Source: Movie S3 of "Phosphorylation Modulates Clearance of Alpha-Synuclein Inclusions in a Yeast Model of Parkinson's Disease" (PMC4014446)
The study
The authors express human aSyn fused to GFP in Saccharomyces cerevisiae from a galactose-inducible promoter, as wild type (WT) or as the S129A mutant, which cannot be phosphorylated at S129, and compare toxicity, distribution in the cell and clearance.

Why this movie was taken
It is part of the tests of whether aSyn is associated with the endocytic machinery. Living cells express WT aSyn-GFP (green) and Jen1-mCherry (red). Jen1 is a plasma membrane transporter that is internalised by endocytosis and degraded in the vacuole; mCherry is pH stable, so it stays visible there. Confocal z-stacks were taken every 10 min after aSyn induction by galactose. The start time, total duration and scale are not given, and no clock or scale bar is visible in the two frames checked. Those frames look very different, so it is unsure whether the same cells are followed throughout. Many of the 67 frames are repeats (about 32 distinct). The captions of Movies S3 and S4 both say WT, so one may be mislabelled.

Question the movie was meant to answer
Where is aSyn-GFP over time, relative to Jen1-mCherry?

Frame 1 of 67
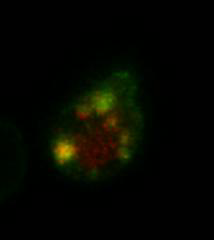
This budding yeast cell makes human aSyn-GFP from a galactose-switched promoter, alongside Jen1-mCherry, a monocarboxylate transporter that serves as endocytic cargo. aSyn binds acidic lipids, and in yeast it typically reaches the plasma membrane first, then gathers into cytoplasmic foci, often with clustered vesicles. Jen1 is normally ubiquitylated at the plasma membrane, internalised, sorted through the trans-Golgi network and endosomes (PMC4244573) and degraded in the vacuole, where mCherry persists. The movie asks whether aSyn foci lie along that route.

The cell is already well past the start of both processes. Jen1 shows no clear surface rim; instead it fills a broad, dim central region, probably the vacuole lumen, and marks several foci around it, so much of it appears to have been internalised. aSyn is weak at the periphery, with one small patch at the narrow end, and is concentrated in foci. The brightest, at the cell edge, contains both proteins, while another large one is mostly aSyn and a smaller one beside it mostly Jen1. A row of smaller foci along the opposite flank of the presumed vacuole also carries both. The mixed foci could be endosomes or trans-Golgi membranes carrying aSyn, or aSyn inclusions that trap vesicles; overlap at this resolution cannot decide. The lumen's lack of GFP does not exclude aSyn delivery, because acidity quenches GFP. A neighbouring cell barely expresses aSyn and shows no Jen1, as expected if expression varies between cells.

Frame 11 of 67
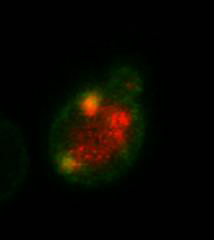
Jen1 keeps moving into the degradative end of the endocytic pathway while aSyn foci consolidate and the smaller ones disappear. Jen1-mCherry brightens in the presumed vacuole. Small mixed foci along its flank come to lie against it, and by the end a strong Jen1 patch occupies its bud-facing side with almost no aSyn. This fits endosomes docking and delivering cargo, but the cell's total Jen1 signal also rises by more than half, so new synthesis, mCherry maturation or a focal shift must contribute; GFP quenching could hide aSyn there.

The separate aSyn-rich and Jen1-rich foci beside the bud come together early into one compact mixed focus that becomes increasingly Jen1-dominated. Endosome fusion or clustering of vesicles around aSyn could both explain this. The opposite mixed focus persists but dims towards the end.

The narrow end is better read as a bud: it rounds up beyond a neck. It carries its own aSyn focus for several stacks, which picks up Jen1 and then fades, leaving faint peripheral aSyn and a small Jen1 focus. aSyn foci are therefore not confined to the mother, and the cell is still growing despite them.

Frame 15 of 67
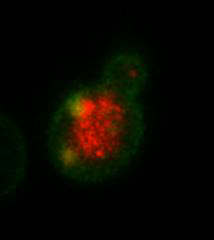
Jen1 is accumulating in the vacuole while the large mixed focus resolves into two neighbouring compartments. The bud-facing Jen1 patch fades first, then Jen1-mCherry brightens across the presumed lumen. The patch may have been late endosomes or a vacuolar lobe that emptied into it, although vacuole rotation or a focal shift could look similar.

In the mixed focus beside the bud, aSyn and Jen1 overlap at first, then separate: aSyn keeps its brightness but comes to lie toward the cell cortex, while Jen1 stays bright against the vacuole. The earlier picture of one compact merged focus therefore needs softening; these are more likely touching structures than a single fused one. One possibility is that Jen1-bearing endosomes dock at the vacuole while an aSyn-vesicle cluster stays outside. Because the aSyn peak does not dim, quenching of GFP in acid is unlikely to be the main cause of the separation.

The opposite focus keeps both proteins but dims further. The bud enlarges, with aSyn along its periphery and a Jen1 focus that drops out of view and returns, so growth continues.

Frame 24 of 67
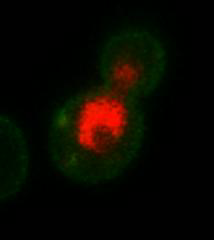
The mother cell appears to be passing part of its vacuole to the bud while Jen1 keeps concentrating in the vacuole. Jen1-mCherry brightens strongly and fills a more compact body, which tapers toward the neck. The bud's small Jen1 focus moves from its far end to the neck side; a larger, dimmer Jen1 compartment then appears just inside the bud, faintly linked to the mother's and holding roughly an eighth of the pair's visible Jen1. This resembles vacuole inheritance, in which Myo2 is known to pull vacuolar membrane along actin cables, though endosomes gathering in the bud could look similar. The round Jen1-poor region indenting the mother's bright body may be the nucleus or a vacuolar lobe holding less cargo.

Both aSyn foci shrink and fade, after the opposite one briefly brightens. The bud-facing one overlaps Jen1 again, then separates toward the cortex, supporting touching structures. Dispersal, autophagy (known to clear aSyn aggregates in yeast, PMC4920419), acid quenching after vacuolar delivery or focal drift could explain the loss. The enlarging bud carries peripheral aSyn but no aSyn focus, and its early one has not returned, so the remaining foci are in the mother.

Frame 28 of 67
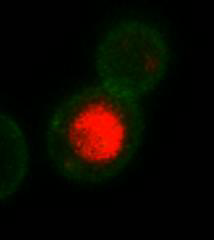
The mother's vacuole withdraws from the neck and keeps most of the visible Jen1 as the cell probably approaches cytokinesis. The Jen1 compartment in the bud first contracts into a short string at the neck, joined to a beak on the mother's vacuole. The mother's vacuole then rounds up, leaving only a small, dim Jen1 patch at one side of the bud, and the bud's share of visible Jen1 falls from about 13% to 3%. The connecting structure fits vacuole inheritance, but the earlier suggestion of successful transfer needs softening: much of this material may have returned to the mother, unless the bud's vacuole moved out of focus. The Jen1-poor region largely fills in, favouring lobe fusion or mixing, although a nucleus moving away remains possible.

aSyn becomes clearer in a band at the neck. Secretion and membrane growth are known to turn there before septation, so aSyn may be binding that membrane, though two overlapping cell surfaces could also add signal. The mother's foci are now faint remnants, the bud-facing one cortical and mostly aSyn.

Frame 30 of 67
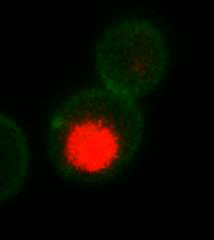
The mother's vacuole completes its retreat from the neck and now looks like one compact, well-filled compartment, so most visible Jen1 stays in the mother. Jen1-mCherry forms a rounder, smaller body toward the far side of the cell, and the remaining Jen1-poor region has filled in. This again favours lobe fusion or mixing, although signal saturation could hide residual unevenness. Cytoplasm now lies between vacuole and neck, perhaps holding the nucleus. The bud's Jen1 patch shifts inward and becomes more diffuse; it could be a small inherited vacuole or endosomes.

The cortical aSyn focus beside the vacuole becomes slightly clearer and still lacks obvious Jen1, so it was not simply fading away; regrowth or a return into focus could explain this. The faint mixed focus opposite the bud is no longer distinct where the vacuole has moved in, so it may have been absorbed, obscured or dispersed. aSyn still marks the neck and both cell peripheries, with no clear sign of separation yet.

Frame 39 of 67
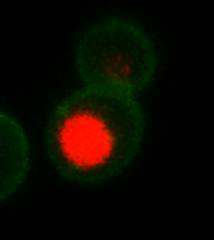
The two cells probably now run as separate compartments: the mother holds Jen1 in one stable vacuole while the daughter organises its own. The daughter's diffuse Jen1 first gathers into a small patch near the neck, then broadens into a dim, uneven body holding only about 4-5% of the pair's visible Jen1. This fits a small vacuole forming from inherited or newly delivered cargo, though clustered late endosomes could look similar. The low share is expected if the mother kept most of the old cargo.

The daughter tilts about the neck once, by roughly 10 degrees, early in the interval and then holds still. The pair stays attached; the tilt is compatible with completed cytokinesis and a remaining septum, but one small shift is weak evidence. aSyn still outlines both cells and the neck.

The mother's cortical aSyn focus persists without clear Jen1, then loosens into a fainter patch; dispersal or focal shift could explain this. A second aSyn spot appears at the vacuole's neck-facing margin, overlapping Jen1, and is still faintly there at the end. It could be a structure docking on the vacuole, but Jen1's saturated signal leaves its exact place uncertain.

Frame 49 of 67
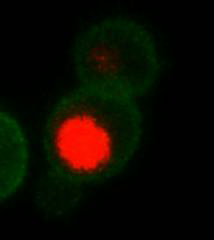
The mother starts another cell cycle: a new bud emerges from the side away from its daughter and enlarges quickly. This supports the earlier reading that the previous division is complete, although the pair stays attached. Budding away from the old neck is typical of diploids, but also occurs in haploids with defective axial budding, so it does not reveal ploidy. The daughter has not visibly budded, as expected if it needs a longer G1.

The new bud carries weak, diffuse aSyn, probably from shared cytoplasm and membrane, with no clear focus or Jen1. The mother's aSyn spot at the vacuole margin lasts one more stack and is then gone, and its last cortical patch fades out, leaving aSyn mainly peripheral and diffuse, while Jen1 remains in the vacuole. Dispersal, clearance or focal shift could explain the losses.

The daughter's dim Jen1 body briefly overlaps faint aSyn near the neck, then lies away from it without clear aSyn, so that overlap was probably incidental. The neighbouring cell's aSyn strengthens without foci, perhaps through continued expression.

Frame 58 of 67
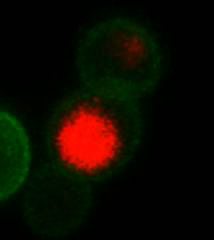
The mother puts this cycle's growth into the new bud, which reaches about three quarters of the daughter's diameter but shows no visible Jen1. Unlike in the first division, the mother's vacuole sends no Jen1-filled extension toward the bud, although it lies close to it. Vacuoles usually enter buds while these are small (PMC8627559), so transfer may have failed, carried too little Jen1 to see, or occurred out of focus. The mother's vacuolar Jen1-mCherry does not decline and looks larger at the end, so both protease-resistant old cargo and continued delivery could maintain it, although a focal shift could add to the final rise.

The daughter's Jen1 body stretches and moves from the neck side to the far side, broadens, then partly condenses and brightens, fitting a mobile vacuole that is still receiving cargo. It has not budded.

In the mother, aSyn forms no lasting focus and its peripheral signal falls by about a quarter, perhaps by dilution into the bud. The daughter's rim stays steady and the neighbour's aSyn strengthens, especially at its periphery, so general bleaching is an unlikely cause; expression probably differs between cells. Tiny Jen1 specks come and go near the mother's old neck, one with faint aSyn, possibly endosomes but too weak to show association.

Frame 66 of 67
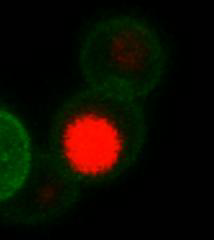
The new bud now acquires its own Jen1-bearing compartment, so the earlier suggestion that transfer had failed needs correcting: it was probably late, or too faint or out of focus to see. Faint Jen1 first appears as two spots, near the neck and deeper in the bud, then as a streak running from the edge of the mother's vacuole through the neck, then as a compact patch detached from the mother, which finally broadens. A faint signal joins the streak to the mother's vacuole, so this fits vacuolar membrane passing through the neck and gathering into a small vacuole, as in the first division; endosomes in the bud remain possible. The mother's vacuole briefly forms a small point on its opposite side, then rounds up and again keeps nearly all visible Jen1, while the daughter's stays mobile and ends slightly dimmer and rounder.

None of these Jen1 bodies carries clear aSyn, which remains weak and mostly peripheral in this family. The early mixed foci therefore leave no lasting visible overlap, although acid quenching could hide vacuolar aSyn. The neighbour's aSyn finally looks more internal, with one small speck, perhaps an early focus or a focal shift.

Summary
This yeast cell sends internalised Jen1 through endosomes towards its vacuole, while galactose-induced aSyn-GFP divides between foci and the cell periphery. No clock is shown; if the 32 distinct stacks are consecutive, the movie covers about 5.2 h, and the same mother is followed throughout. At frame 1, the cell has mixed, aSyn-rich and Jen1-rich foci around a dim presumed vacuole; its young bud soon carries an aSyn focus too, which gains Jen1 and fades by frame 11. By frame 15 (about 1.2 h), Jen1 accumulates in the vacuole, while the bud-facing mixed focus shows adjacent aSyn and Jen1 parts. Total Jen1 signal roughly doubles by frame 30, so synthesis or mCherry maturation adds to delivery. The vacuole extends towards the bud around frame 24, then rounds up by frame 30 (about 2.3 h), keeping most visible Jen1. One mainly aSyn cortical focus persists beside it, then fades by frame 49 (about 3.8 h), when the mother is budding again. By frame 66, daughter and new bud contain dim Jen1 bodies, probably small vacuoles, and aSyn in this family is weak and mostly peripheral. Growth therefore continued despite the foci.

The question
ASyn-GFP starts mainly in foci, several overlapping or touching Jen1-mCherry, and ends mostly at the cell periphery, away from vacuolar Jen1. Frame 1 best shows overlap, and frame 15 shows overlap resolving into neighbours. Frame 30 shows an aSyn focus without clear Jen1; a faint aSyn spot then sits on the vacuole margin around frames 34–41, and frames 49 and 66 show no lasting visible overlap. The movie answers partly: it supports transient closeness to Jen1-bearing compartments, but cannot distinguish aSyn on endosomes from vesicles clustered around aSyn. The outcome is not general: in Movie S4, also labelled WT, mixed foci stay bright beside the vacuole for nearly 5 h before the aSyn signal collapses. Foci that grow and persist are also seen in the S129A cells of Movie S2, while the WT cells of Movie S1 stay largely peripheral, so this movie looks more like WT, but two single-cell movies cannot settle the labels. Acid quenching could hide vacuolar aSyn-GFP, saturated Jen1 could mask weak overlap, and one family is followed.

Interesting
1. The mother keeps about 90% or more of the visible Jen1 through two buddings, apart from a brief peak of about 13% in the first bud at frame 24. Vacuolar contents may be shared unequally, or buds may build vacuoles mainly from new endosomal material, as inheritance mutants do (PMC4586482). The asymmetry is clear, and saturation in the mother makes it an underestimate; its cause is uncertain. Photoconvert vacuolar cargo, label vacuolar membrane with FM4-64, and compare with *myo2* or *vac17* mutants defective in inheritance.

2. The neighbour's aSyn rises about eightfold without persistent foci, and without visible Jen1, while the mother's foci disappear. Foci may depend on cell state, history or Jen1 traffic as well as aSyn amount. Confidence is low to moderate, because only part of the neighbour is visible. Measure total aSyn and foci in many whole cells, with and without Jen1-mCherry, using promoter shut-off and autophagy mutants.

3. aSyn forms a band at the neck around frames 28–30. It may bind membrane delivered for septation, but two overlapping cell surfaces could add signal. Confidence is low. Compare with a general plasma membrane marker, time it against Myo1 ring closure, and use a membrane-binding-deficient aSyn such as A30P.

